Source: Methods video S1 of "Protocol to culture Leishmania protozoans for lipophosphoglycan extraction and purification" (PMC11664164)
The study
A methods paper on growing Leishmania parasites in vitro, keeping them in or moving them between life-cycle stages, and harvesting lipophosphoglycan (LPG), a large surface molecule. The protocol is written mainly for L. braziliensis clinical isolates but is also used for other species.

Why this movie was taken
It is a reference for the microscope check of a culture a few days after thawing, made to judge whether the parasites have adjusted to the medium and serum batch. It shows procyclic promastigotes (the proliferative, insect-stage form, which carries a flagellum) in logarithmic growth phase. Cultures are kept at 26°C without shaking in Grace's insect medium with 20% fetal bovine serum. Single panel, light microscopy; no fluorescent marker is described, and the colour tint is not said to report anything. The protocol uses an inverted phase-contrast microscope and lists a 10x objective, but the settings for this movie, the species or strain, frame interval and scale are not stated. No clock or scale bar is visible in the frames supplied.

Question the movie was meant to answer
What do procyclic parasites in logarithmic phase look like in culture, how are they distributed, and how do they behave over time?

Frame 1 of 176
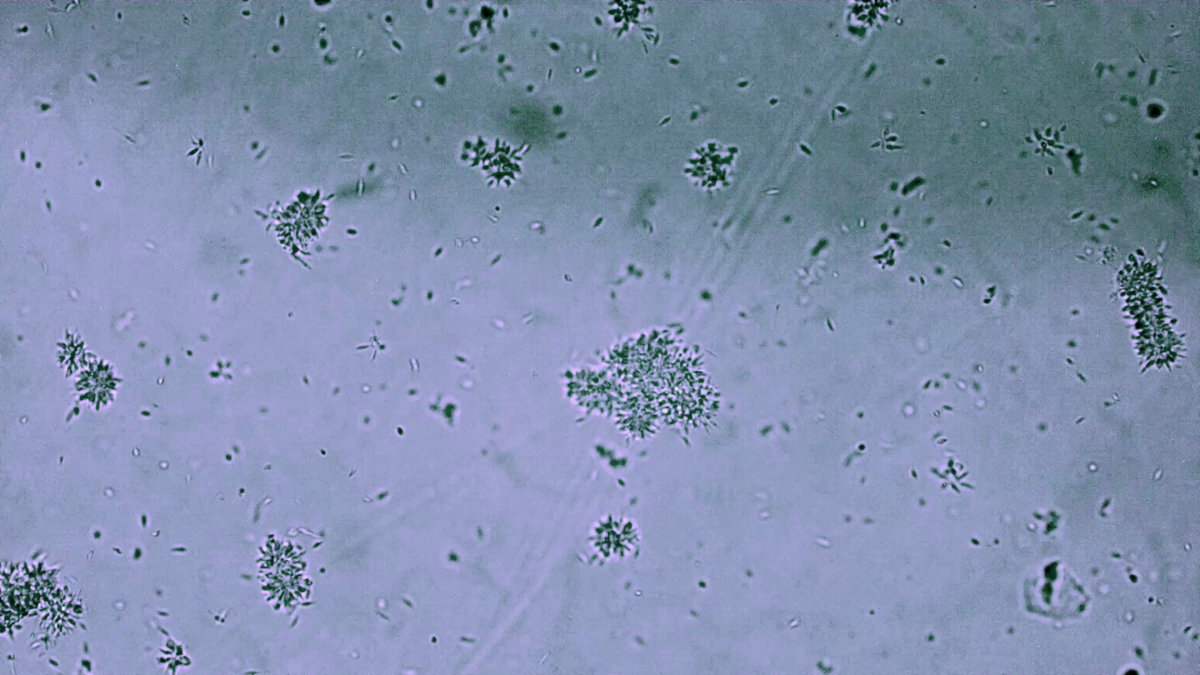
These are Leishmania promastigotes, the form that multiplies in the sand fly gut, here growing in insect medium. Each is a single cell with one flagellum at its front end, which normally pulls the cell forward with waves running from tip to base (PMC7595685). Lipophosphoglycan coats the body and flagellum; it is implicated in holding promastigotes to the fly midgut, best shown for L. major, although strictly procyclic cells did not bind in one test of two other species (PMC2935393). Nothing here labels it. The movie asks how a log-phase population is distributed and whether it is active, a sign that the thawed cells have adapted.

The population is now split between dispersed single cells and rosettes. Rosettes range from a handful of cells to compact balls of dozens, and the largest, lobed or elongated groups look like several joined together. Their tapered bodies radiate outward, which fits the known arrangement with flagella entangled or adhering at the centre, although flagella are not clearly resolved here. Rosettes probably grow by division with daughters staying attached, by recruitment of swimmers, or both. The single cells vary from slender to short and oval, partly because they lie at different angles and depths. Many rosettes fit a proliferating culture, but one frame cannot show division or swimming.

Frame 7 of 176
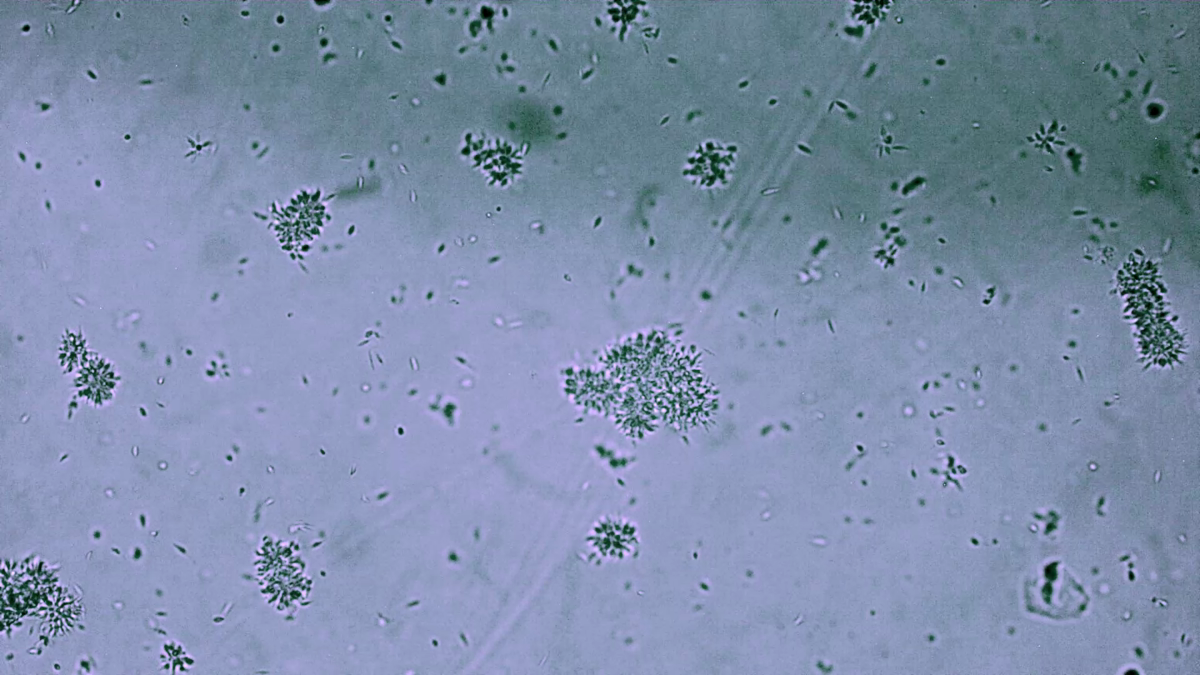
The promastigotes are alive and motile, and how far they move depends on how they are tethered. Cells in the smallest rosettes swing and re-space around a shared centre: the loose star of a few cells left of the largest cluster opens into a less regular group, and the small rosette at upper right splays into a clearer star. Large rosettes hold their positions, with only slight shifts among their outer cells. Probably each attached cell keeps beating its flagellum, but in a big radial group the pulls largely cancel, while a few cells stay unbalanced.

Among the single cells, most barely move and some turn on the spot, but a few slender ones begin to travel, covering up to about a body length in this short interval, each in its own direction. These are free swimmers. The stationary rosettes and the differing headings argue against bulk flow as the cause. Slow singles may be resting, stuck to the plastic or dead. The opened star could be loosening, but the frames do not show cells joining, leaving or dividing.

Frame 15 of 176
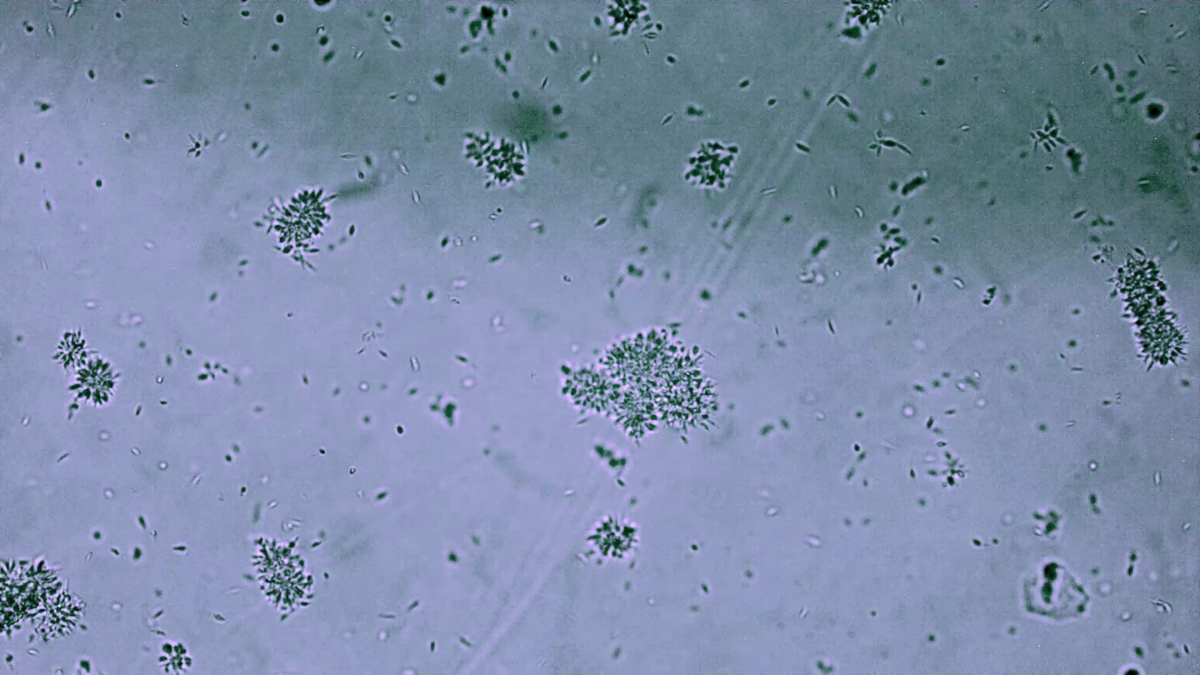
The small rosettes keep rearranging while the large ones hold their shape and place, which supports the idea that each cell's freedom depends on how many neighbours share its anchor. In the handful-sized rosette above the cluster of short cells at upper right, the promastigotes first stay in a compact star. Then one side stretches outward, ending with slender bodies nearly end to end. A tethered cell may be swinging out flat, pulling away, or being joined by a swimmer; its flagellum is not resolved, and it has not separated.

The neighbouring star to its right does the opposite of its earlier splaying: several cells gather into a narrow tuft on one side. Splaying there was therefore probably ordinary swinging about a flexible attachment rather than break-up. The star at lower right fades and blurs, probably by tilting or shifting in depth. Most single cells hardly travel, and neither division nor a completed detachment is visible.

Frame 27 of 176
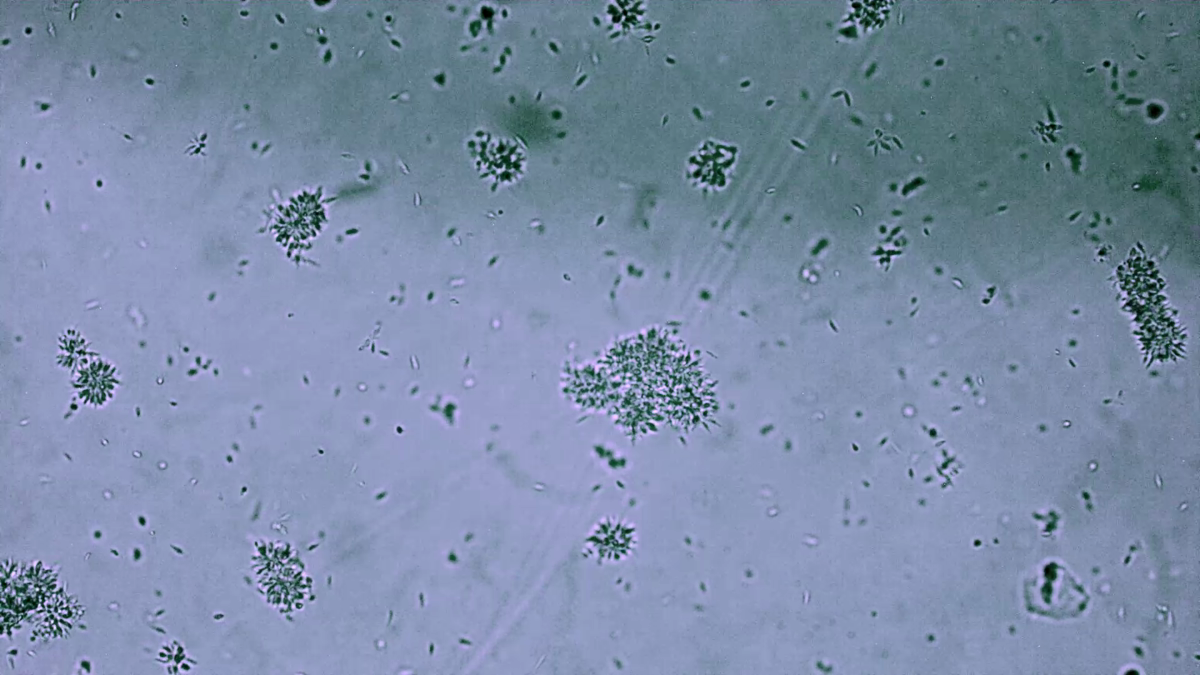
The small rosettes keep flexing about their anchors without coming apart. In the handful-sized star whose side had stretched outward, the promastigotes draw back over this interval into a compact, evenly spread star. That makes the earlier stretch most likely a tethered cell swinging out flat, and argues against a cell pulling free. Its neighbour to the right briefly splays again, then folds into a squat cluster, and the lower cells of the rosette beneath them fan out sideways. Probably each flagellum still beats against a flexible attachment, so the group cycles through shapes as the pulls shift.

Free cells are now clearly swimming among these anchored groups. A slender single that has just passed the small group beside the far-left pair moves on by several body lengths without stopping, so contact range alone does not make a swimmer attach. Such swimmers are a minority; most singles turn or shift slightly in place.

The large and elongated rosettes, and the joined pair at far left, keep their place and outline, with only small adjustments of their outer cells. No division can be followed, and no swimmer is seen to join, so the movie has not yet shown how rosettes grow.

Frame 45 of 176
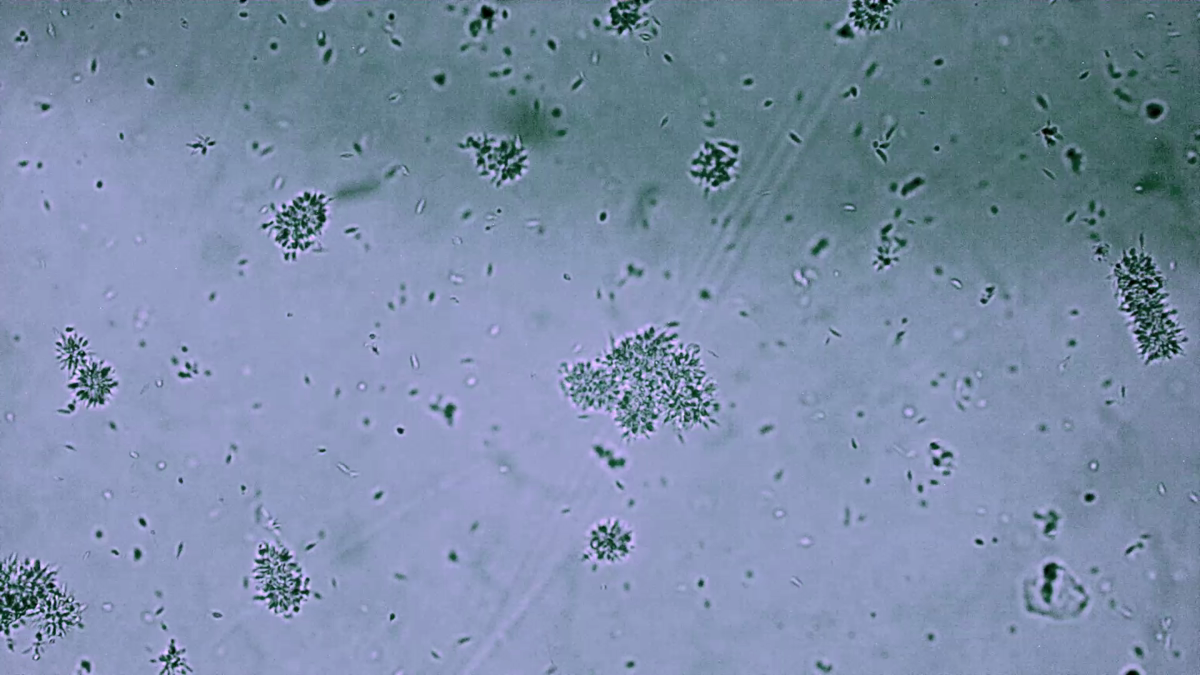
Swimming cells now meet anchored groups, the first sign here of how rosettes could grow. In the small group beside the far-left pair, a lone promastigote swims up over several body lengths, touches the lower edge and can no longer be told apart from its members. Another swimmer, out of focus, travels down to the pale file at the upper end of the lower-left rosette and stops beside it. The loose, stretched star right of and below the largest group closes up with a knot of two or three cells just above it, becoming one compact group, while two cells at its lower edge are left behind. Contact is visible in each case; a lasting attachment is not proven.

The largest group shows its organisation more clearly: narrow gaps sharpen between radial lobes while the whole stays in place. This supports several anchors, although tilt or depth could sharpen the gaps, and whether the lobes met or subdivided cannot be told.

The open star at upper right narrows into a tuft, another swing about a flexible attachment. Most singles still travel little, but a minority swim several body lengths along smooth curves. No division is resolved.

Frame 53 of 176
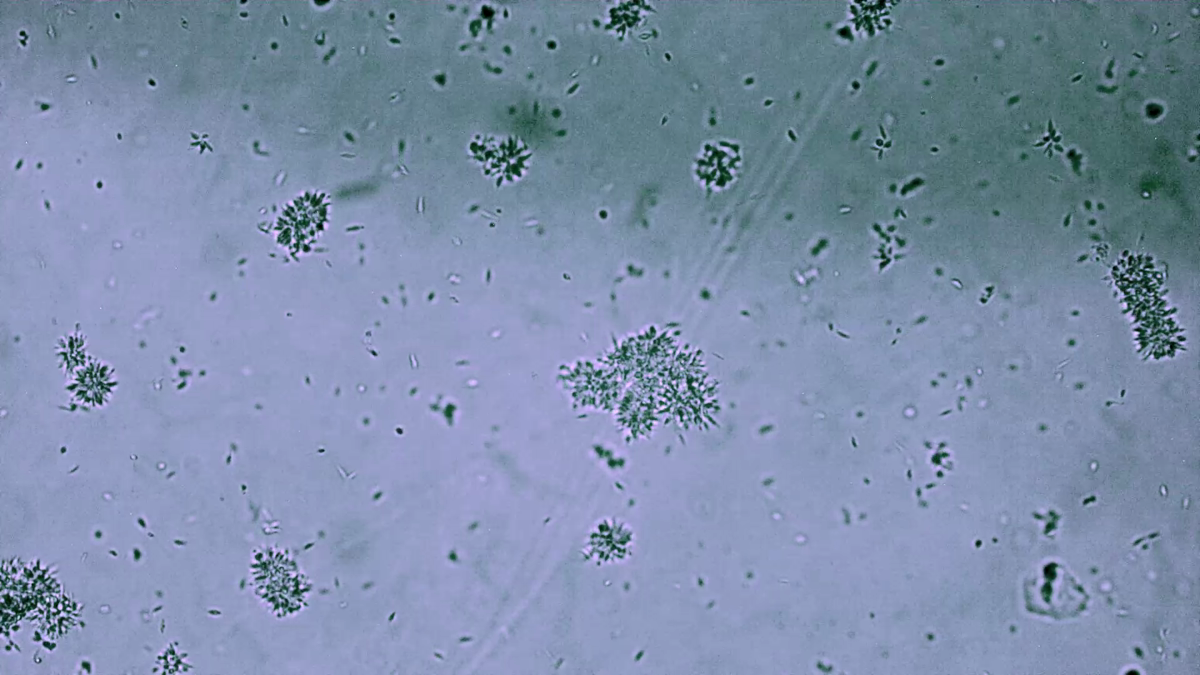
The small rosettes complete another round of opening and closing, which strengthens the view that their promastigotes are motile cells on durable, flexible tethers. At upper right, the tuft reopens into a clear star of slender bodies, while its neighbour to the left, stretched out again at the start, gathers into a compact star for the second time. The rosette beneath that neighbour goes the other way, from a tight cluster to a looser, elongated fan. Because nearby groups change in opposite directions, drift of the medium or a general focus change is unlikely; each group's own flagella probably drive it.

In the larger rosette above and left of the biggest group, the cells resolve into a small knot beside a radial star, so it too may have two anchors. The biggest group keeps its lobes, and bodies in its left lobe stand out more sharply, perhaps through tilting or a depth shift. Most single cells stay near their places, and no division or escape is visible.

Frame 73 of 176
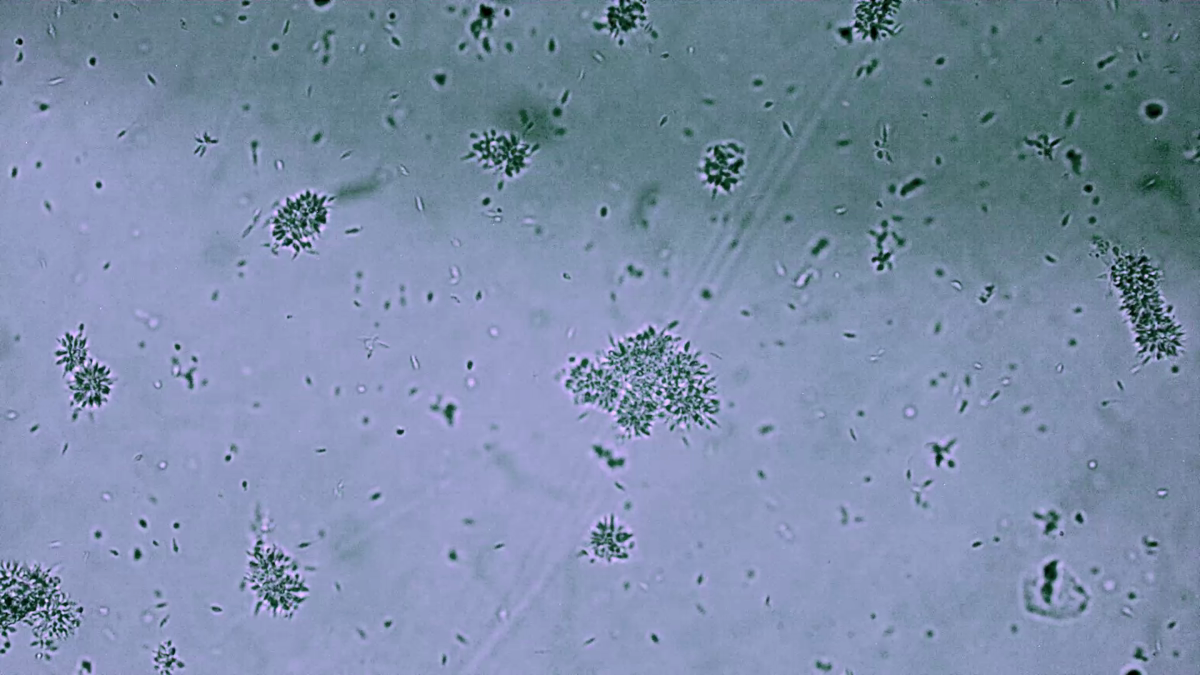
The attachments prove loose enough to let cells leave, at least briefly. In the small star left of the largest group, the promastigotes line up, then one slender cell comes away from the side, moves off by more than a body length with a clear gap behind it, turns, and is back against the knot by frame 67; the group then splays into a clear star. It may have stayed on an unresolved flagellar tether, or detached and rejoined. Late in the interval a pale cell slides out from the lower end of the elongated rosette until a gap opens behind it, and a dark one swings out beside it. The pale one was probably a member, although a swimmer emerging from underneath would look alike.

The star at far upper right flattens sideways as its left neighbour stretches lengthwise, so each group still moves on its own. The lower-left rosette goes from rounded to tapered, with the loose file still at its upper end. Above and left of the largest group, the small knot merges into the adjoining star, weakening the two-anchor reading.

The largest group stays put. Many singles barely move while others swim in arcs, and no division is visible.

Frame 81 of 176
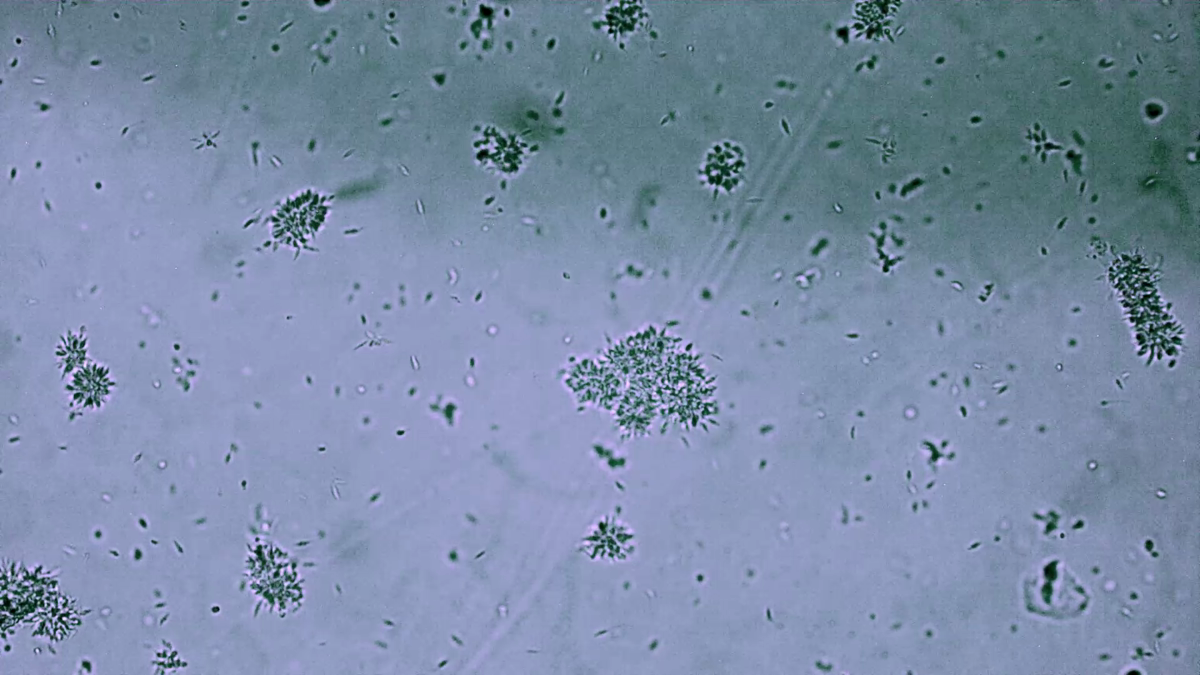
The tethered promastigotes keep reshaping their small groups, each on its own schedule. The far upper-right star, flattened sideways before, swings its bodies outward into a taller, clearer star, while its left neighbour shortens from a lengthwise file into a tight tuft with one slender cell angled out. The group beneath that neighbour forms an upright file ending in a tuft. Together with a blurred, almost motionless neighbour to its side it looks like a ring, but that neighbour does not take part, so a single anchor in the tuft with a few cells strung above it explains the shape well enough.

The pale cell that slipped from the lower end of the elongated rosette moves on until it lies beside a single cell about two body lengths from the rosette, so this looks like a real departure. The dark cell that swung out with it stays within about a body length of the edge. Close by, a nearly stationary single shows a fine thread, probably its flagellum.

An isolated cell approaches the small star left of the largest group. The mid-sized rosette above and left of the largest group rounds up, and the one below it fans sideways. The elongated rosette keeps its place. No division is visible.

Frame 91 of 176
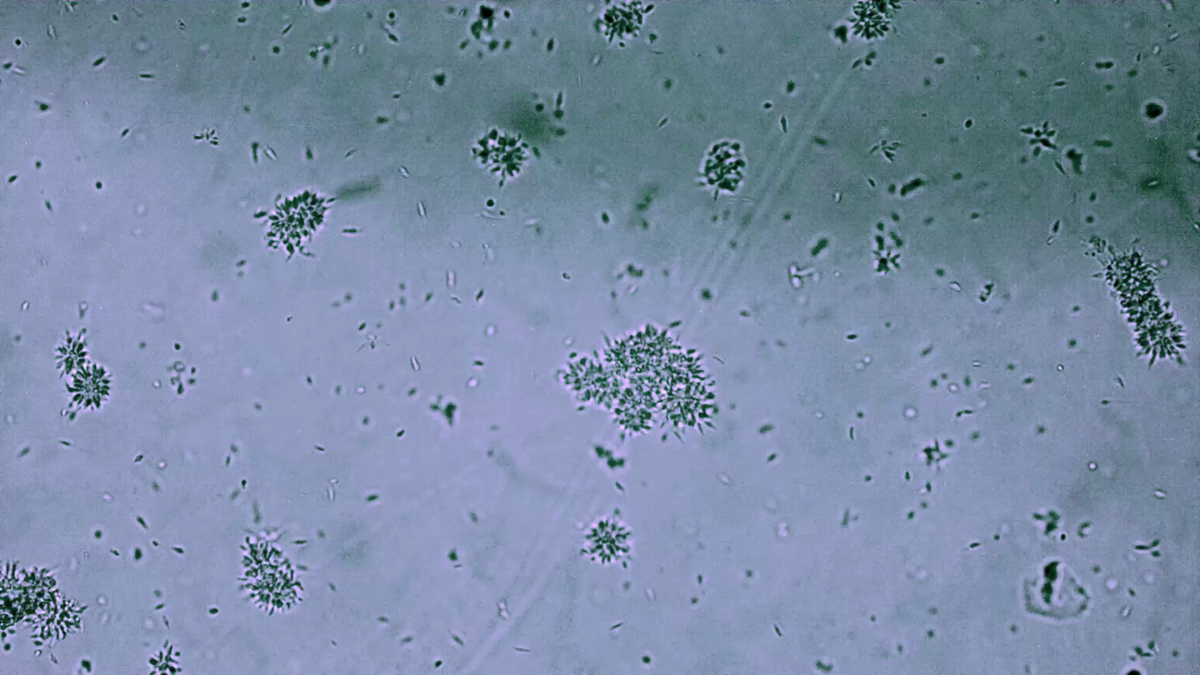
The lower cells of the group with the upright file, at upper right, gather into a small radial star while the others stay as a short file above it. A shared centre with a few looser cells fits this best; the blurred neighbour that completed a ring-like outline stays still and is probably not a member. The group above it opens from a tuft into a clear star and stays splayed, while the star at far upper left folds into a compact row, so small groups still move independently.

The cell that left the elongated rosette now overlaps the single it reached, so departure can be followed by a new close contact; whether the two adhere is not resolved. At the small star left of the largest group, the approaching cell stops within about a body length and turns on the spot without joining.

Mid-sized rosettes are flexible too. The one below the largest group draws its sideways fan back into a rounded radial form, and the lower-left rosette rounds up from its taper, so that taper was probably reversible swinging. The largest group holds position, while the elongated one has tilted by roughly ten degrees since the start. Most singles barely travel, and no division is visible.

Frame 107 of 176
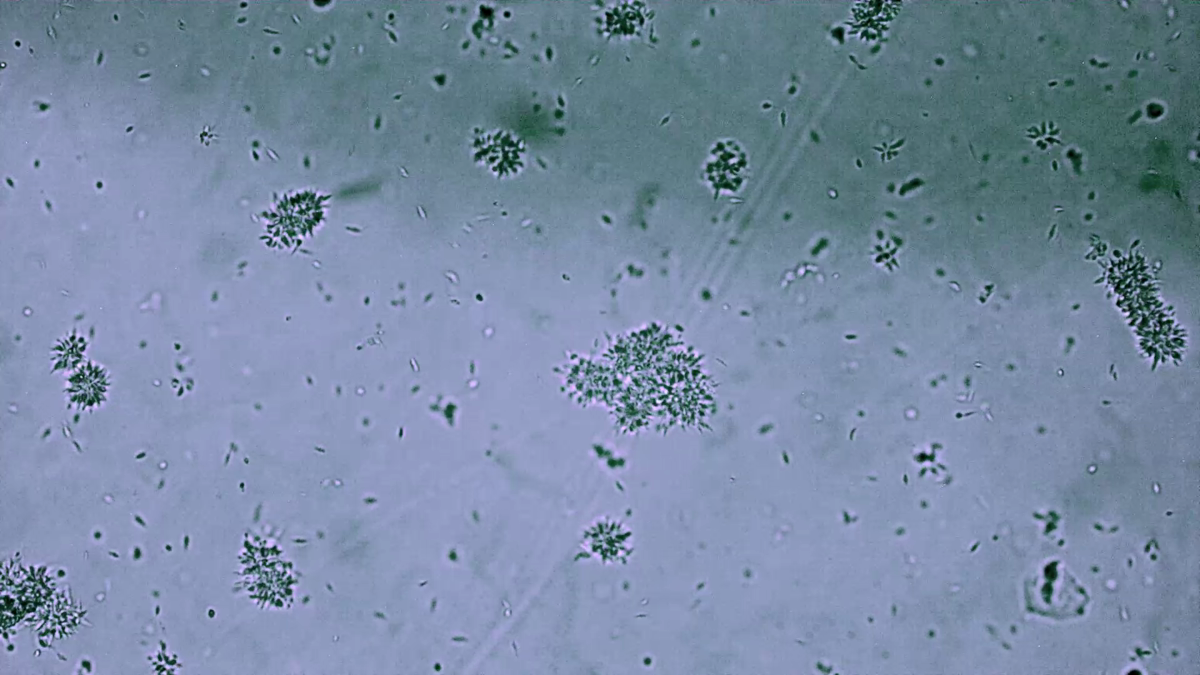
The promastigotes of the upper-right group with the file now behave as one rosette. A small star with a file above it first keeps that arrangement, then the file shortens and its cells swing in, and by the end slender bodies point outward around one centre. This strengthens the shared-anchor reading. Probably the file cells were tethered all along and were swung round by their own flagella, although flagella are not resolved and a late-joining swimmer cannot be excluded.

Free cells meanwhile come and go. The one that hovered beside the small star left of the largest group moves off again without joining, so nearness does not commit a swimmer to attach. Near the lower end of the elongated rosette, the cell that left it and its new neighbour separate into two distinct bodies, then lie side by side; they were followed as two cells that met, so this is not a division.

The out-of-focus group between the largest group and the upper-right stars opens from clustered bodies into a loose arc. The far upper-left row opens back into a star, and the star at lower right loosens. The largest rosette keeps its place. Most singles travel little, while a minority swim in arcs.

